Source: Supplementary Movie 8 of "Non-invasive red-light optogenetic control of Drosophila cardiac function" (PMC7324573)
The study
The authors express light-sensitive opsins in the fly heart, shine red light (617 nm LED) through the intact animal, and image the heart at the same time with optical coherence microscopy (OCM), at several developmental stages.

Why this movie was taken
It tests a train of red-light pulses on a larva expressing halorhodopsin (NpHR), an inhibitory opsin, in the heart (UAS-NpHR; 24B-GAL4; food with all-trans-retinal). Pulses are at 1 Hz with 90% duty cycle, so light is on about 0.9 s and off about 0.1 s per cycle; the LED spot covers the whole heart tube. Top: label-free greyscale OCM cross-section of the heart (brightness is back-reflected near-infrared light); larvae were imaged in the posterior heart segment. Scale bars 20 µm. Bottom: a plot drawn as the movie plays, from 0 to 10 s; black is heart size in the axial direction (Dimension-Z, µm), red steps are the light pulses, and the red star is the current time point.

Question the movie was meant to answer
Does pulsed red light affect the beating of this larval heart, and if so, how does heart motion relate to the light being on or off?

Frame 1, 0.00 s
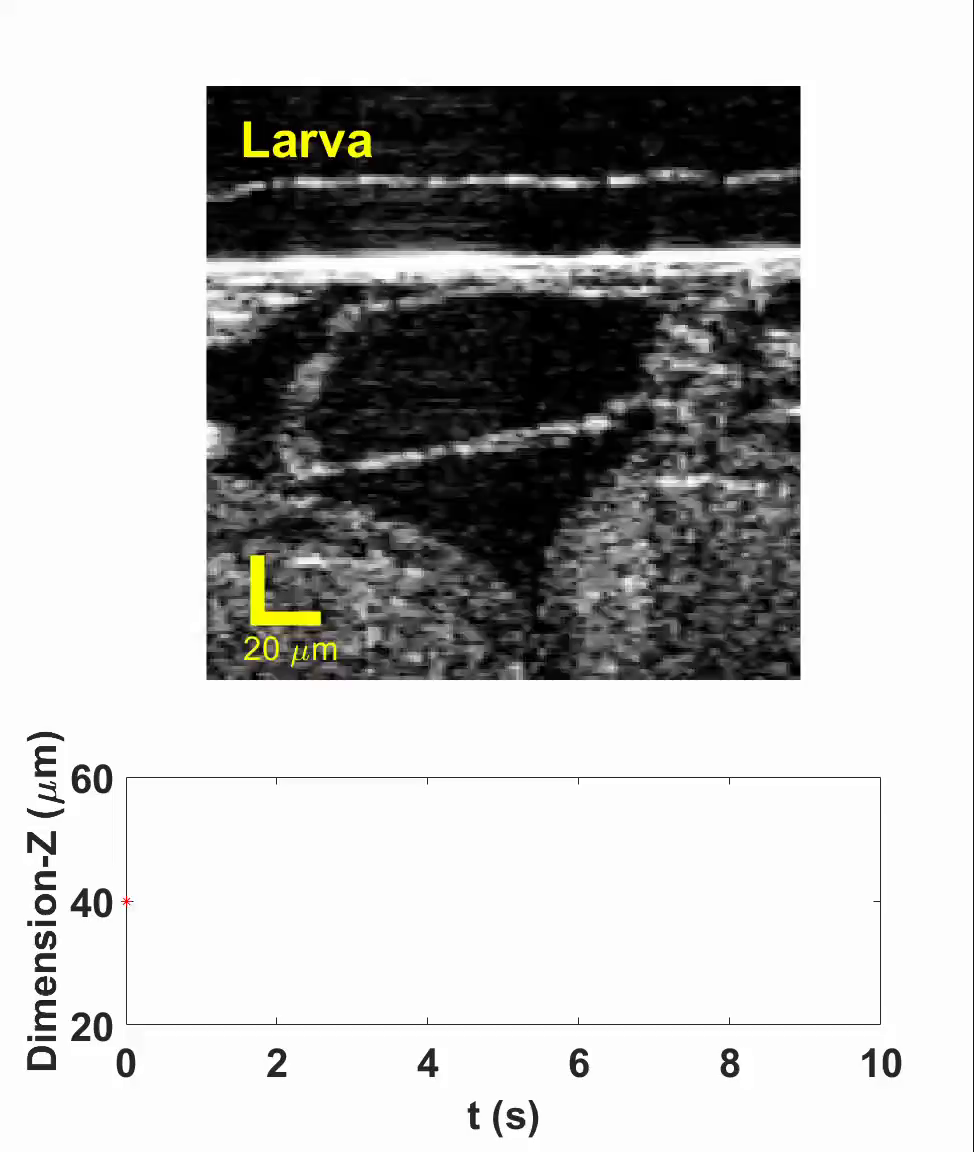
The larval heart is a muscular tube slung beneath the dorsal cuticle, with a wall one cell thick made of paired cardiomyocytes, and here it is cut across its wide posterior chamber. The thin reflective wall encloses a dark lumen of weakly scattering hemolymph. Fluid of the open body cavity lies beneath it, and the granular tissue alongside is probably fat body.

From other work, this heart is myogenic: the larval pacemaker sits posteriorly, and each depolarization opens calcium channels, triggers contraction and sends hemolymph toward the head. Alary muscles and wall elasticity help the tube reopen.

Halorhodopsin, with retinal as its chromophore, pumps chloride into the cell when lit. It should hyperpolarize cardiomyocytes, hold them below threshold and keep the heart relaxed. The brief dark gaps, about 0.1 s each, then test whether release from inhibition permits a beat. Because 24B-GAL4 drives widely in mesoderm, body-wall muscle may be affected too.

At this moment the chamber is open, with its ventral wall well away from the dorsal one and an axial size of about 40 µm. That fits a relaxed or only partly contracted heart, but one frame cannot give its phase, and no light pulse is plotted yet.

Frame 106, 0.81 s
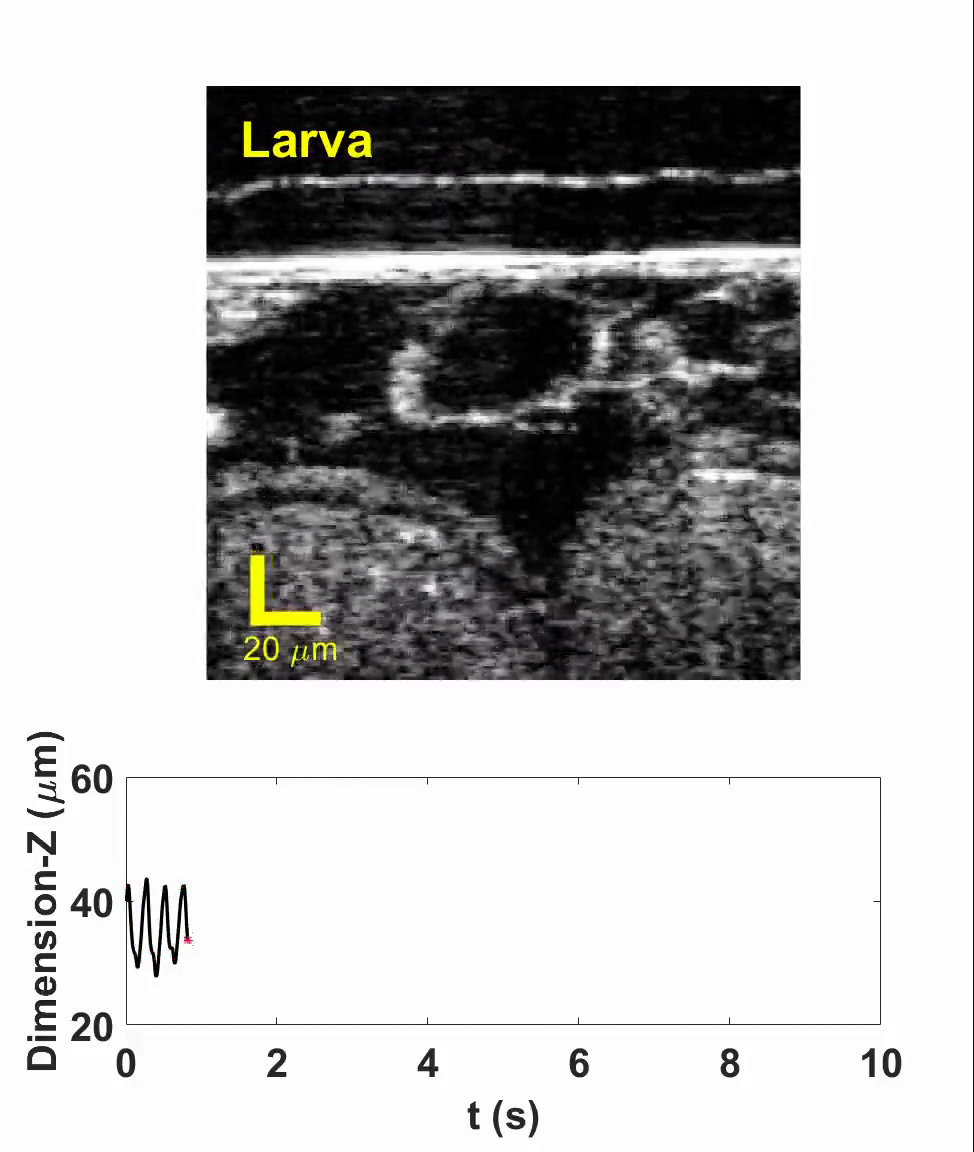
The heart is beating on its own rhythm: no light pulse is plotted yet, so this is the baseline for the test. Axial size swings between about 28 and 43 µm every 0.25 s, near 4 beats per second, as expected of a free-running pacemaker without chloride pumping by halorhodopsin.

Axial size alone does not show how contracted the chamber is. When it is smallest, the lumen is wide and flat, with the ventral wall stretched obliquely. As it reaches its peak and starts to fall, the side walls have drawn inward and the lumen is rounder. Now, with axial size falling through 34 µm, the lumen is only about 46 µm wide, against about 104 µm at the start, and its side wall looks thicker, so the cardiomyocytes are contracted. Its cross-section falls by about two-thirds in each beat, from roughly 3,450 to 1,050 µm², so the chamber empties rather than only changing shape.

Circumferential myofibrils probably round the tube first and then shrink it; alary muscles probably pull it wide again. Some sliding of the heart through the section may contribute. The wide chamber at 0 s now reads as relaxed and filled.

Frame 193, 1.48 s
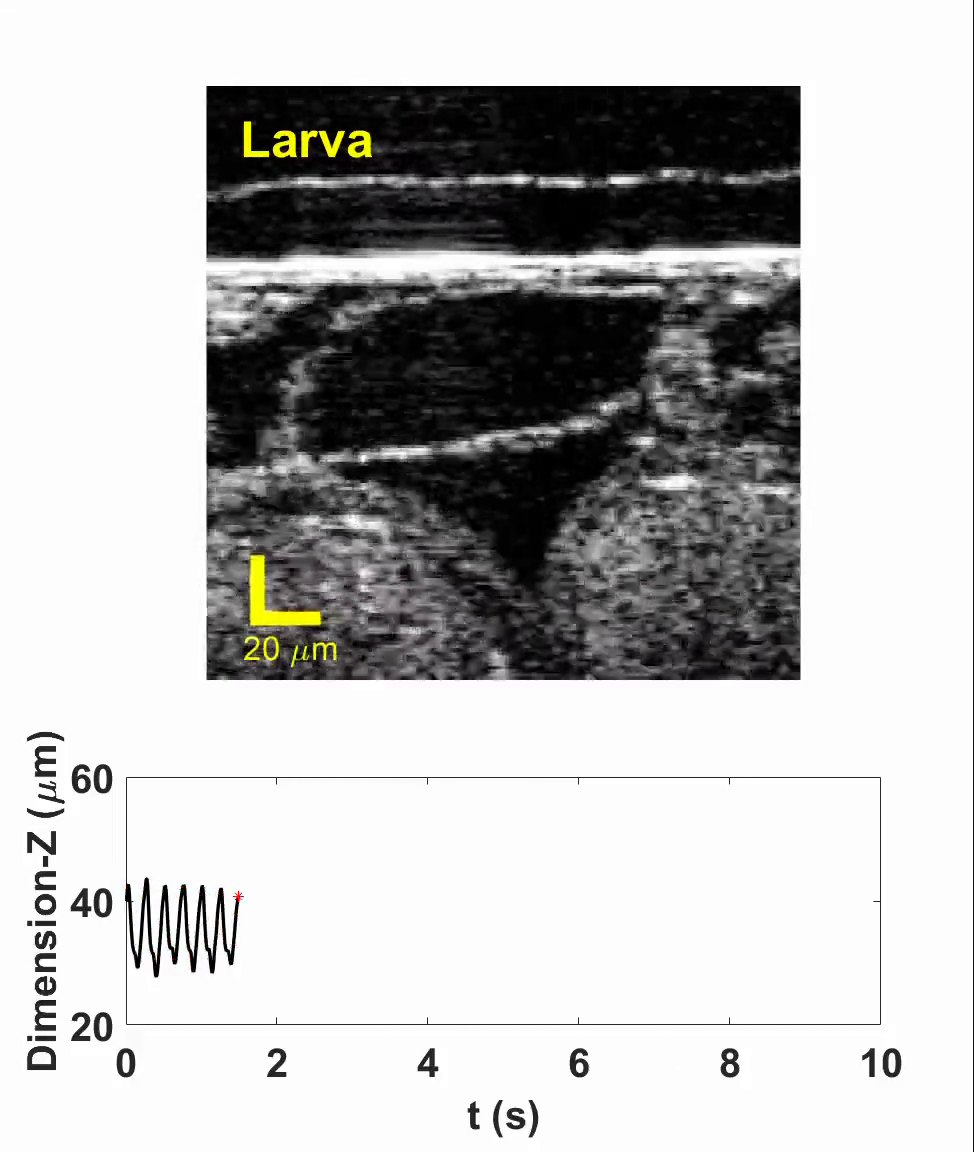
The pacemaker keeps the heart beating steadily without light. Axial peaks still come about every 0.25 s and reach 42–43 µm, while troughs stay near 28–30 µm, so the baseline is stable and the resting heart is not slowing by itself.

These beats support the earlier reading and order the cycle. A wide, flat chamber deepens as it fills: it is already about 100 µm wide while axial size is still rising, as now at 41 µm. Near the peak the side walls pull inward and the lumen rounds; moments later it is about half as wide, with a thick side wall. By the trough the tube has spread sideways again, stretching the ventral wall. Contraction and the start of reopening fit within roughly 0.1 s. Alary-muscle tension and elastic recoil probably drive that quick widening, with hemolymph entering through the ostia, though neither is resolved here.

A 0.1 s dark gap is therefore shorter than one full beat, but comparable to one contraction.

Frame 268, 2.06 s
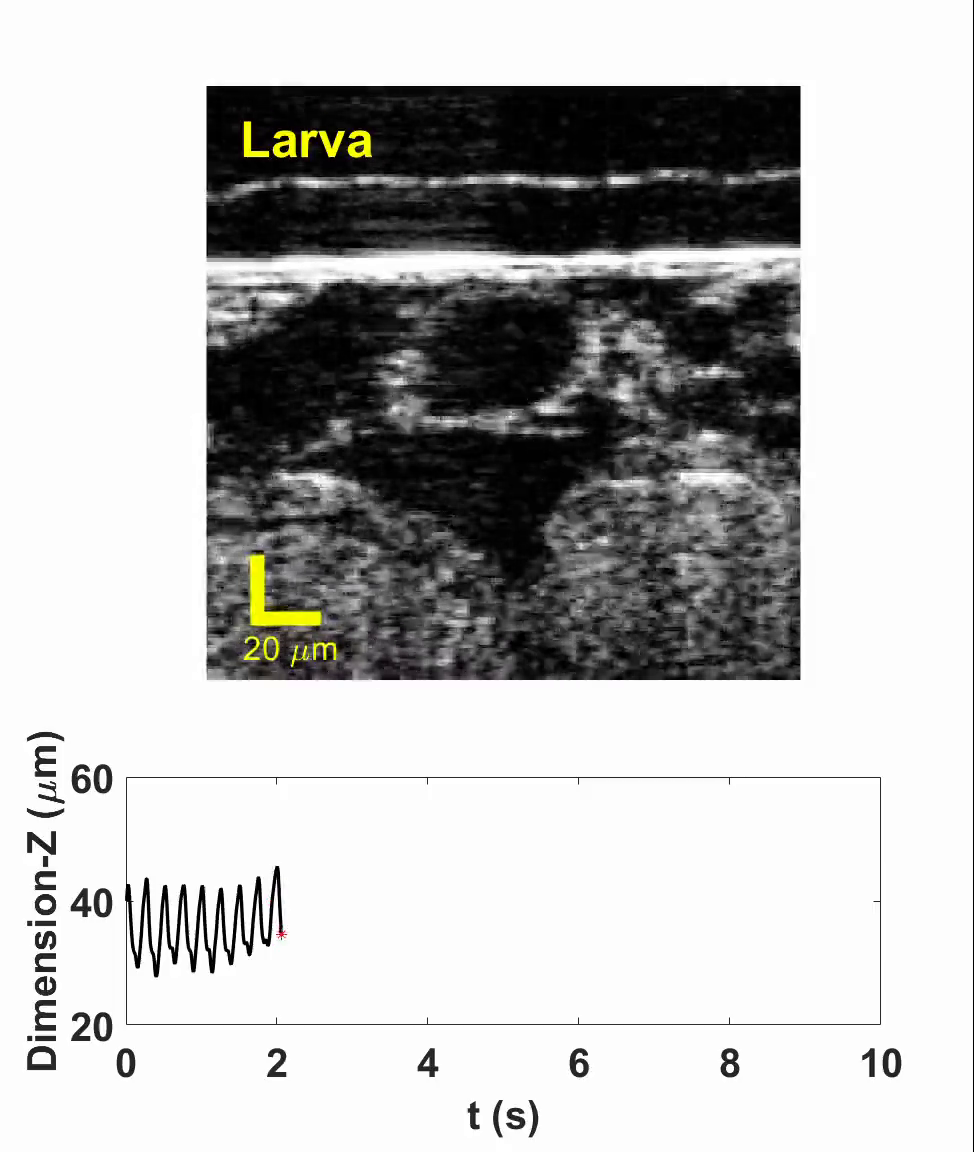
The pacemaker keeps its rhythm without light, firing every 0.25 s or so, but each beat now runs at a slightly larger axial size. Troughs have risen from about 29 to 33 µm and the latest peak reaches about 45 µm, so my earlier "stable" baseline holds for rate but not for size. Halorhodopsin cannot explain this drift, as no pulse is plotted.

The cardiomyocytes still contract strongly: within about 0.1 s the wide, filled chamber narrows to a round lumen roughly 45 µm across with thick side walls, as now. Ejection therefore does not appear to be failing. The tissue beneath the heart has also shifted, leaving a broader fluid space under the contracted tube, so a small body or gut movement may have changed the section or the heart's filling; one plane cannot separate these.

When light arrives, a change in beat timing or a lost contraction will be stronger evidence of inhibition than a few micrometres of drift.

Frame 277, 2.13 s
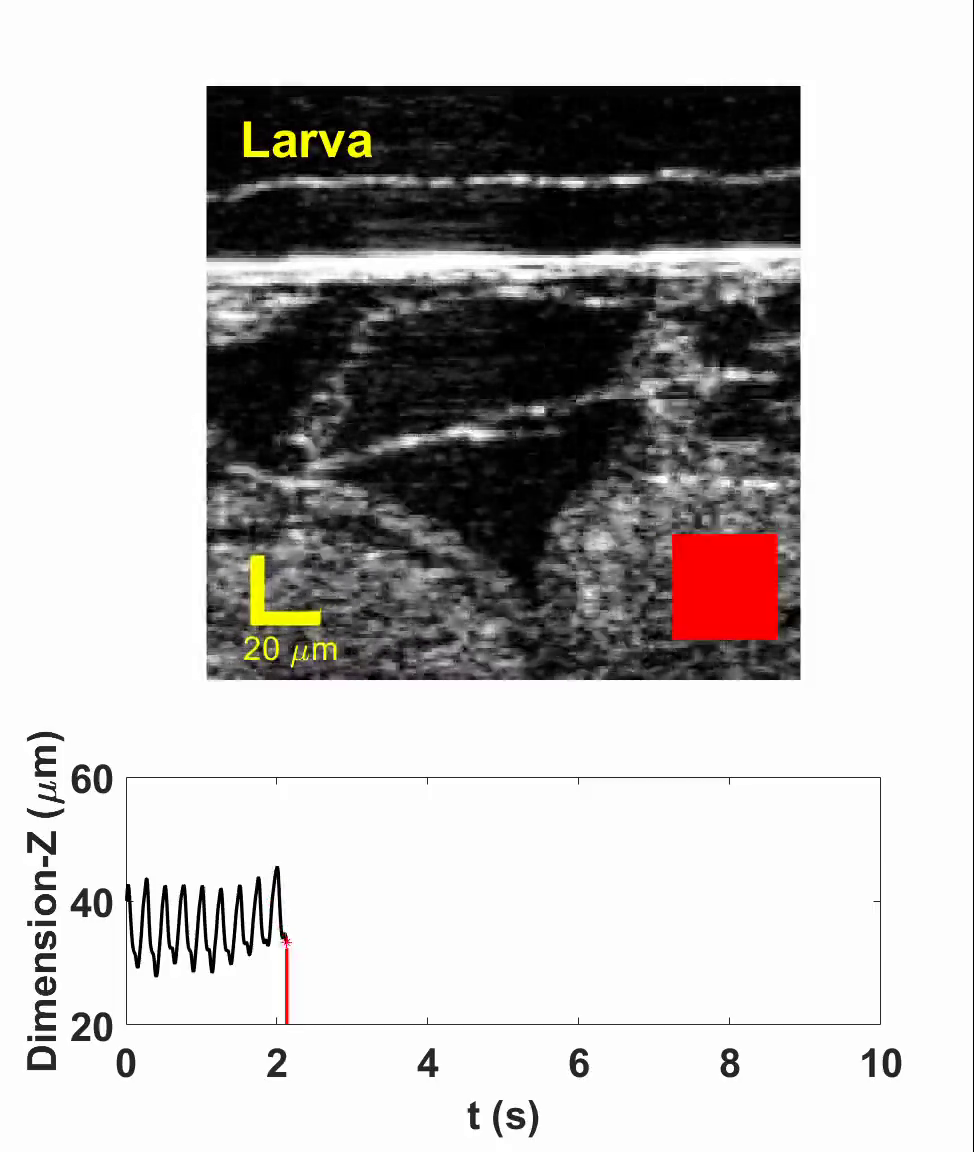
The first red light reaches the heart just as it is reopening after a normal beat, so halorhodopsin is only now driven to pump chloride into the cardiomyocytes. The relaxation itself is not a light effect. The tube was still narrow at 2.08 s, had clearly widened by 2.10 s in the dark, and is now about 90–100 µm wide with its ventral wall stretched thin and oblique, while axial size has barely changed, at 33–34 µm.

Reopening this fast, within about 0.05 s, and mainly sideways fits recoil of the wall and pull from the alary muscles once the cardiomyocytes let go, as proposed earlier.

The timing makes a clean test. The last axial peak was near 2.0 s, so an unaffected pacemaker should bring the next contraction at about 2.25–2.3 s. In other preparations halorhodopsin currents begin within milliseconds, so hyperpolarization could block that beat. Sustained inhibition should leave the chamber wide and filled, without the inward pull of its side walls.

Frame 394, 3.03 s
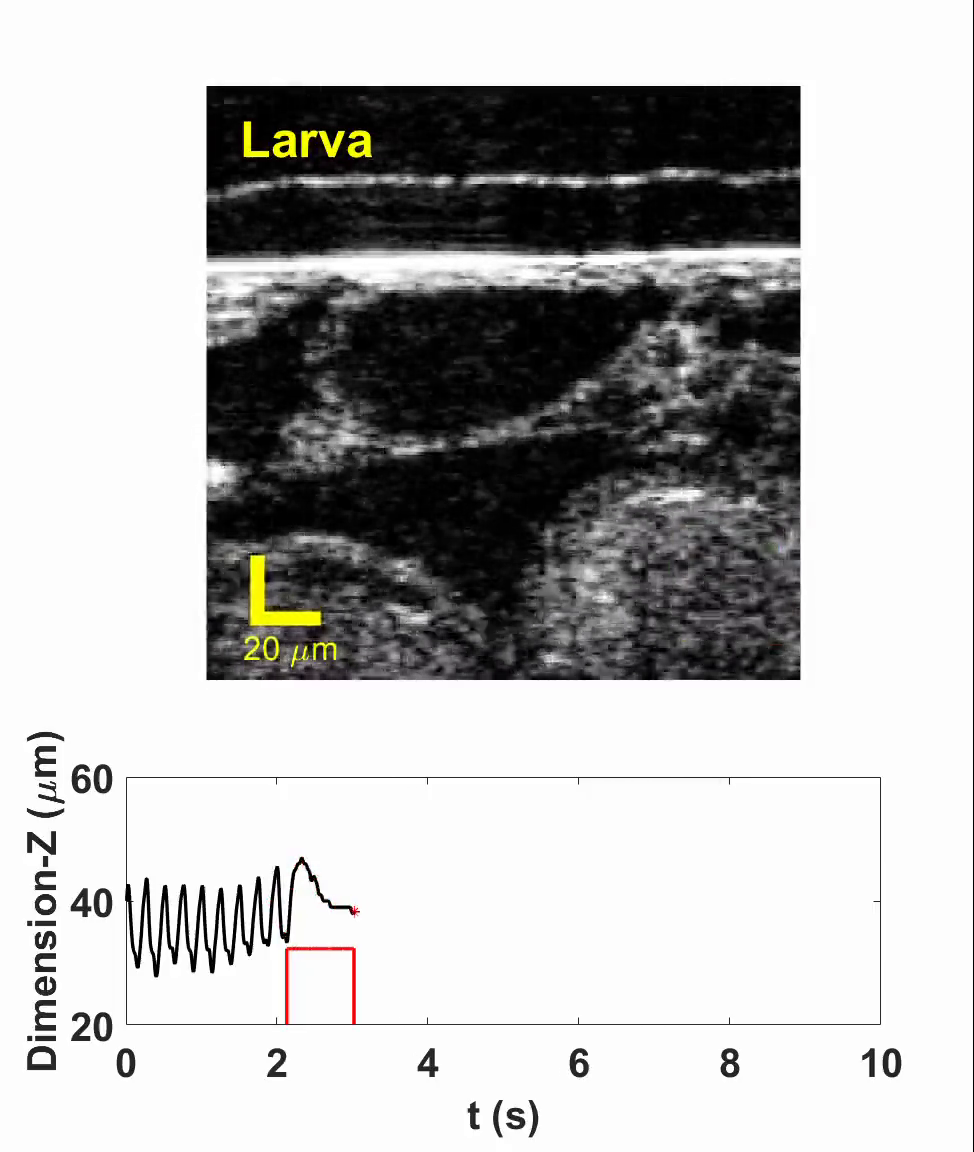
Red light stops the heart in its relaxed, filled state, as expected if halorhodopsin's chloride pumping holds the cardiomyocytes below threshold. The filling already under way runs to completion, taking axial size to about 47 µm near 2.33 s, but the contraction that should follow never comes. Through about 0.9 s of light, long enough for three or four beats, the trace shows no further beat and the lumen stays some 90–100 µm wide, without its side walls snapping inward.

Axial size then sags to about 39 µm by 2.75 s and levels off. This is far slower than a beat's fall, and the ventral wall settles into a smooth slope, so hemolymph is probably redistributing passively between the slack tube and the body cavity. The tissue beneath also retreats, widening the fluid space; body-wall muscle relaxing under 24B-driven opsin could contribute.

The pulse has just ended, so any rebound must now appear within a 0.1 s gap.

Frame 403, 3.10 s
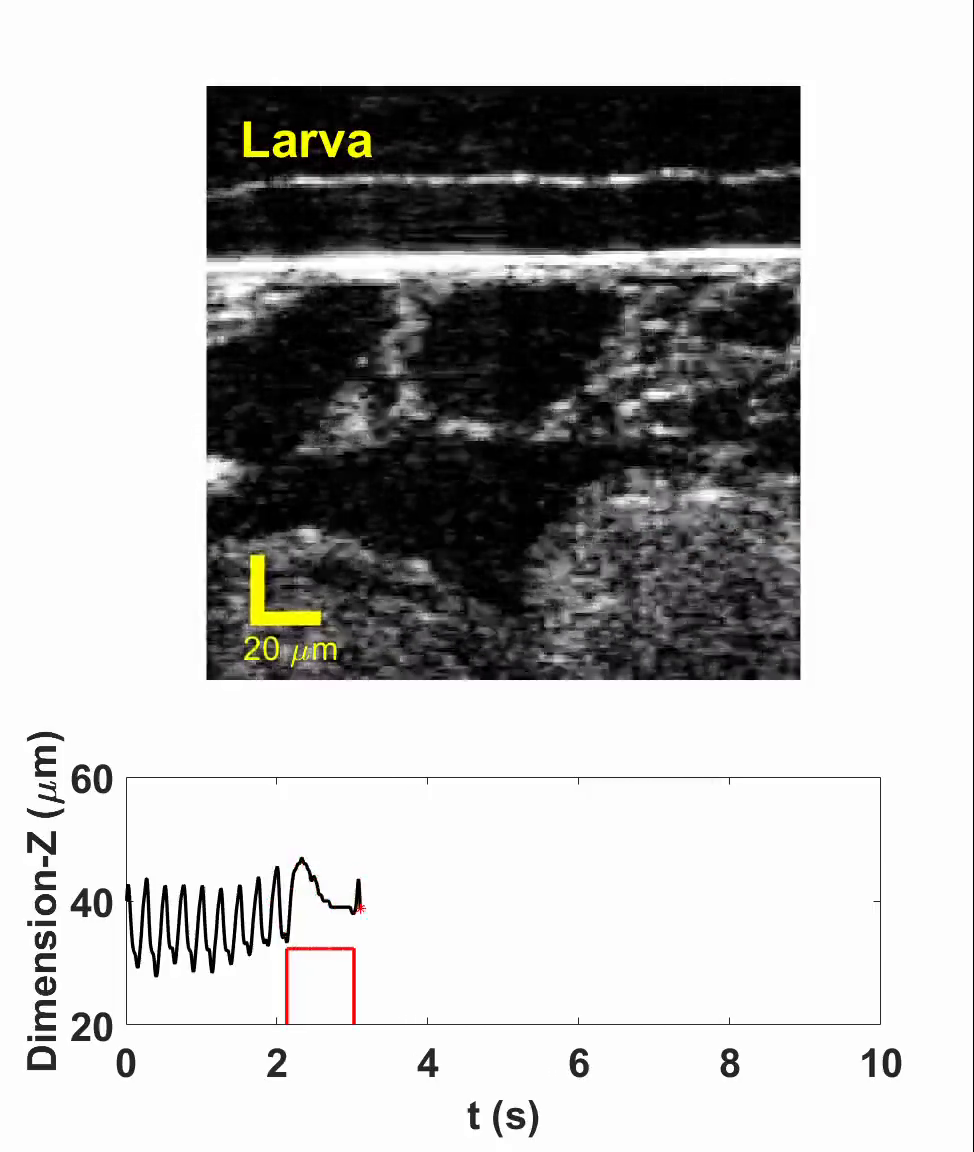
The heart escapes inhibition almost as soon as the light goes off and fires a contraction. Axial size begins to rise by about 3.05 s, within roughly 0.03–0.04 s of the pulse ending, and by 3.08 s the side walls are clearly drawing inward. By 3.10 s the lumen has narrowed from roughly 100 to 60 µm and the side wall has thickened, so the cardiomyocytes kept their ability to contract during the arrest.

Axial size rises from 38 to about 43–44 µm at 3.08 s while the chamber's cross-section shrinks, then drops to 39 µm. The upstroke of this beat is therefore contraction rounding an already filled tube, not filling.

A free-running pacemaker could have waited up to 0.25 s, so this short delay suggests rebound excitation. Hyperpolarization probably freed calcium channels from inactivation or opened an inward pacemaker current. Chloride loaded by the pump could also favour depolarization, because in larval muscle chloride's equilibrium potential lies positive to rest (PMC6789470). A coincidental beat remains possible until later gaps repeat the timing.

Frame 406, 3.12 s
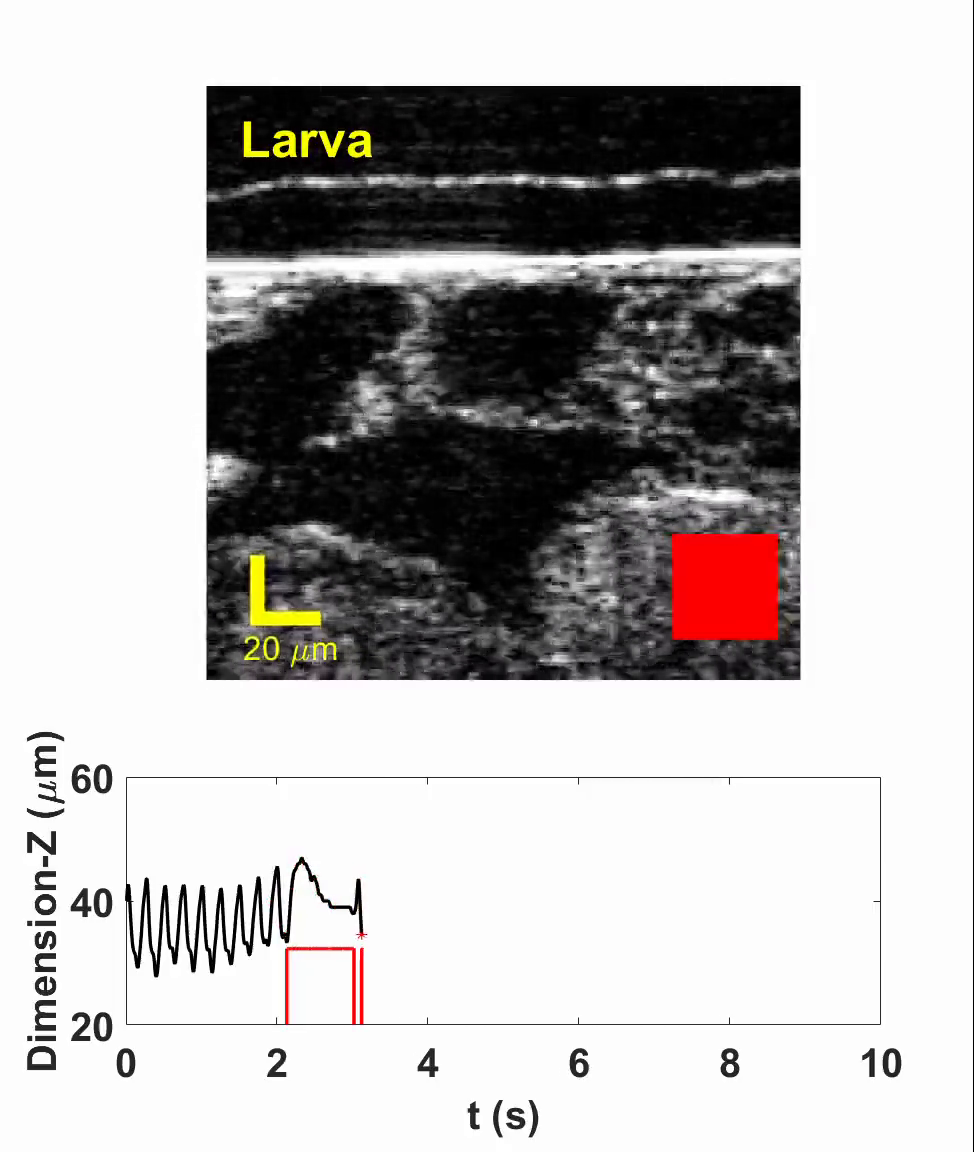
The cardiomyocytes are still squeezing as red light returns, completing the ejection that began in the dark gap. Axial size falls from about 39 to 34–35 µm in roughly 0.02 s. The lumen also narrows slightly, to about 50 µm, while the ventral wall lifts toward the cuticle. With both dimensions shrinking, the chamber's cross-section is falling, which fits emptying better than a simple change of shape.

The second pulse has only just begun, so most of this shortening happened in the dark. Renewed chloride pumping should hyperpolarize the cells and cut off further calcium entry, but it cannot immediately remove calcium already released or detach working myosin. This contraction is therefore probably past the point where halorhodopsin could cancel it.

The gap allowed one beat to start. If light again holds the membrane below threshold, the tube should reopen and refill, then stay wide until the next gap near 4.0 s.

